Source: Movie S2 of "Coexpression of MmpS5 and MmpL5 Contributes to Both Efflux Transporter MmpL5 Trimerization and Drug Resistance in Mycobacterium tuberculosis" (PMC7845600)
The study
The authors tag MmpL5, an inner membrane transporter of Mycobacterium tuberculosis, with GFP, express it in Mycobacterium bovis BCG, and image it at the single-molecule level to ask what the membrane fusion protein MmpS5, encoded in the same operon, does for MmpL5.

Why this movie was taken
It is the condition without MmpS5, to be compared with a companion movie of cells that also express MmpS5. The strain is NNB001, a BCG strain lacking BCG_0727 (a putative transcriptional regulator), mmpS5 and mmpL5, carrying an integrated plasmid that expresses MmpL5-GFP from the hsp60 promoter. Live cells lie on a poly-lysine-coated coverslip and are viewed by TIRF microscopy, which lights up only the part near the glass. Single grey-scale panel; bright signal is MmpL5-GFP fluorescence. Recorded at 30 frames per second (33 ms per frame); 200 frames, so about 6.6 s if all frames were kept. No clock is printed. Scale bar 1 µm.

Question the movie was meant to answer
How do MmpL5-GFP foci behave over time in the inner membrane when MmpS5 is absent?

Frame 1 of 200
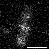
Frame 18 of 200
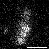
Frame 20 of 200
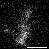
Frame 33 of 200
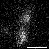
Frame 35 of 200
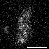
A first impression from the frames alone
MmpL5-GFP keeps returning to the same few sites although no focus lasts. Frames: patches form and disperse within about 0.1-0.3 s, yet they reappear at the same three places throughout (for example frames 6, 57, 80, 126, 165 and 200 at or near the dense end; 18, 103, 173 and 198 on the middle flank; 33, 126 and 171 in the opposite half). My earlier count gave about 108, 80 and 66 of 200 frames, against a typical 20 elsewhere in the cell. Known: mycobacteria have a distinct inner-membrane domain in subpolar and sidewall patches. Inference: a pump without its partner may still pause at preferred membrane regions or binding sites, so losing MmpS5 would mean weak, repeated retention rather than purely free diffusion. Uneven distance from the glass could give the same map.

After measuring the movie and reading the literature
Pump glow has fixed hot spots, meaning unclear
In the one bacterium filmed without the partner protein, the pump's glow is brighter at two small spots fixed to the cell, but its apparent returns to them are just what an unevenly bright cell would give, and the movie cannot tell pausing from membrane lying nearer the glass.

The test this claim most needs cannot be run: nothing in the files shows a uniform membrane label, and there is one cell without MmpS5. What follows is about that cell only.

The first reader saw patches of the drug pump MmpL5-GFP forming and vanishing yet returning to three places, and suggested the pump still pauses at preferred membrane regions.

The returning is not separate evidence. I counted peaks in 110, 60 and 121 of 200 frames at the dense end, flank and opposite half. Shuffling every pixel in time, which keeps the average brightness and destroys motion, gave 120, 61 and 144. Of 13 frames named by the first reader, 8 have a peak at the stated place. The dense end is a broad zone, not a point, and does not stand out from the rod's smooth profile.

Two places do hold. The field drifts by 0.2 um, and a glass-bound spot that bleaches in one step gives an independent ruler. After correction the flank and opposite-half sites reappear in 4 of 4 quarters, and glass-only alignment agrees. Simulated free diffusion on a smooth rod, at the paper's diffusion coefficient, matches the map's stability in 1 or 2 of 100 runs, though two lasting sites alone arise in 9-13 of 100, and in 40% if diffusion is slower.

Why they are bright is untested. Membrane nearer the glass makes each passing molecule brighter; a trap holds molecules longer. The opposite-half site fluctuates like a visibility bump but persists like binding. The flank shows no persistence at all, and fluctuates as if there were no visibility bump. I put visibility at 55%, retention or clustering at 25%, chance or processing at 20%, by judgement.

Stable hot spots also occur in 2 of 2 movies with MmpS5, where foci are visibly longer-lived, so a stable map is not a mark of the partnerless pump.

The paper describes random diffusion; I found no preferred sites in the passages read. Its Figure 1A integrated image of this cell shows the spots without comment. The blot shows no free GFP. Patchy bacterial membrane proteins with mobile and immobile populations are established in B. subtilis (PMC6120080), and MmpL3 and MmpL10 are unevenly placed in mycobacteria. What remains new is small: two fixed bright sites of unknown cause, in one cell.

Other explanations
(1) Repeated retention or clustering without MmpS5, about 25%. For: opposite-half persistence (above) and run/shuffle ratio 1.52 (no site 1.35 +/- 0.14, binding about 1.58); site amplitude falls and recovers (opposite half 45,62,59,20,38,18,40,27; flank 59,17,21,41,38,16,27,20 per 25 frames). Against: flank lag 3-5 / lag 1 is -0.04, below binding (0.41-0.44 +/- 0.13) and even below no site (0.17 +/- 0.14); flank run ratio 1.30 is within 1.1 SD of no site (1.18 +/- 0.11). So 1 of 2 sites shows any persistence.
(2) A few immobile molecules or clusters (inside the 25%). For: excess roughly 0.2-1.5 single-GFP equivalents in most blocks, from rough fits. Against: excess rises again after falling; blinking not excluded.
(3) Chance of few molecules or processing, about 20%. For: roughly 8-21 single-GFP equivalents of signal; two lasting sites arise by chance in 9-13% at the paper's D and 40% at slower D. Against: map correlation is reached in 1-4%, up to 8% in an earlier set of 50.
(4) Static autofluorescence or free GFP, under 5%. Against: sites fluctuate at least as much per unit signal as neighbours; the blot shows no free-GFP band in the L5-GFP lane.
(5) Drift, repeated frames, saturation: drift blurs the sites; no duplicates; at most 1.3% saturated pixels, scale bar included. About half of all pixels are clipped to zero, which exaggerates contrast.

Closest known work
NEAREST: PMC6120080 (opened at search words): most B. subtilis membrane proteins form patches or puncta, about 20% polar; mobile and immobile populations, with monomers proposed to leave and rejoin assemblies. Same kind of claim; differs in organism, tracking and many cells. Left as new: only that MmpL5 without MmpS5, in one BCG cell, has two fixed bright sites of unknown cause.
PMC10148836 (opened): MmpL3 polar, MmpL10 more even, in M. smegmatis. Same family; cell-cycle time scale, not MmpL5.
PMC12346298 (opened): AcpM-MmpL5 2D arrays, proposed to form without MmpS5; structural, and argues arrays aid diffusion, which does not predict pausing.
PMC5784251 (opened): mycobacterial membrane domain, subpolar in growth, sidewall under starvation; MmpL5 membership not shown.
PMC4768149 (opened): AcrB-GFP mobile without TolC (D 3.5e-2); same assay, no site map in passages read.
Search entries only, not opened: PMC10127668, PMC6656915, PMC4016276.

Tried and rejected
Peak counts as evidence of return: reproduced by a time-shuffled static map. Uncorrected maps: 4 px drift. The dense end as a site: no excess over the smooth profile. My earlier statement that smooth diffusion never gives three lasting sites: 4 of 100 runs do at D 0.034 and 1473 counts. Separating visibility, trap and binding: the two sites conflict, with 12-14 simulations per model and a guessed noise model. Some simulations also miss the data's autocorrelation or variance. Molecule equivalents: several fits hit bounds. Not runnable: normalisation by a uniform label; more MmpS5-free cells; sparse-label dwell times.

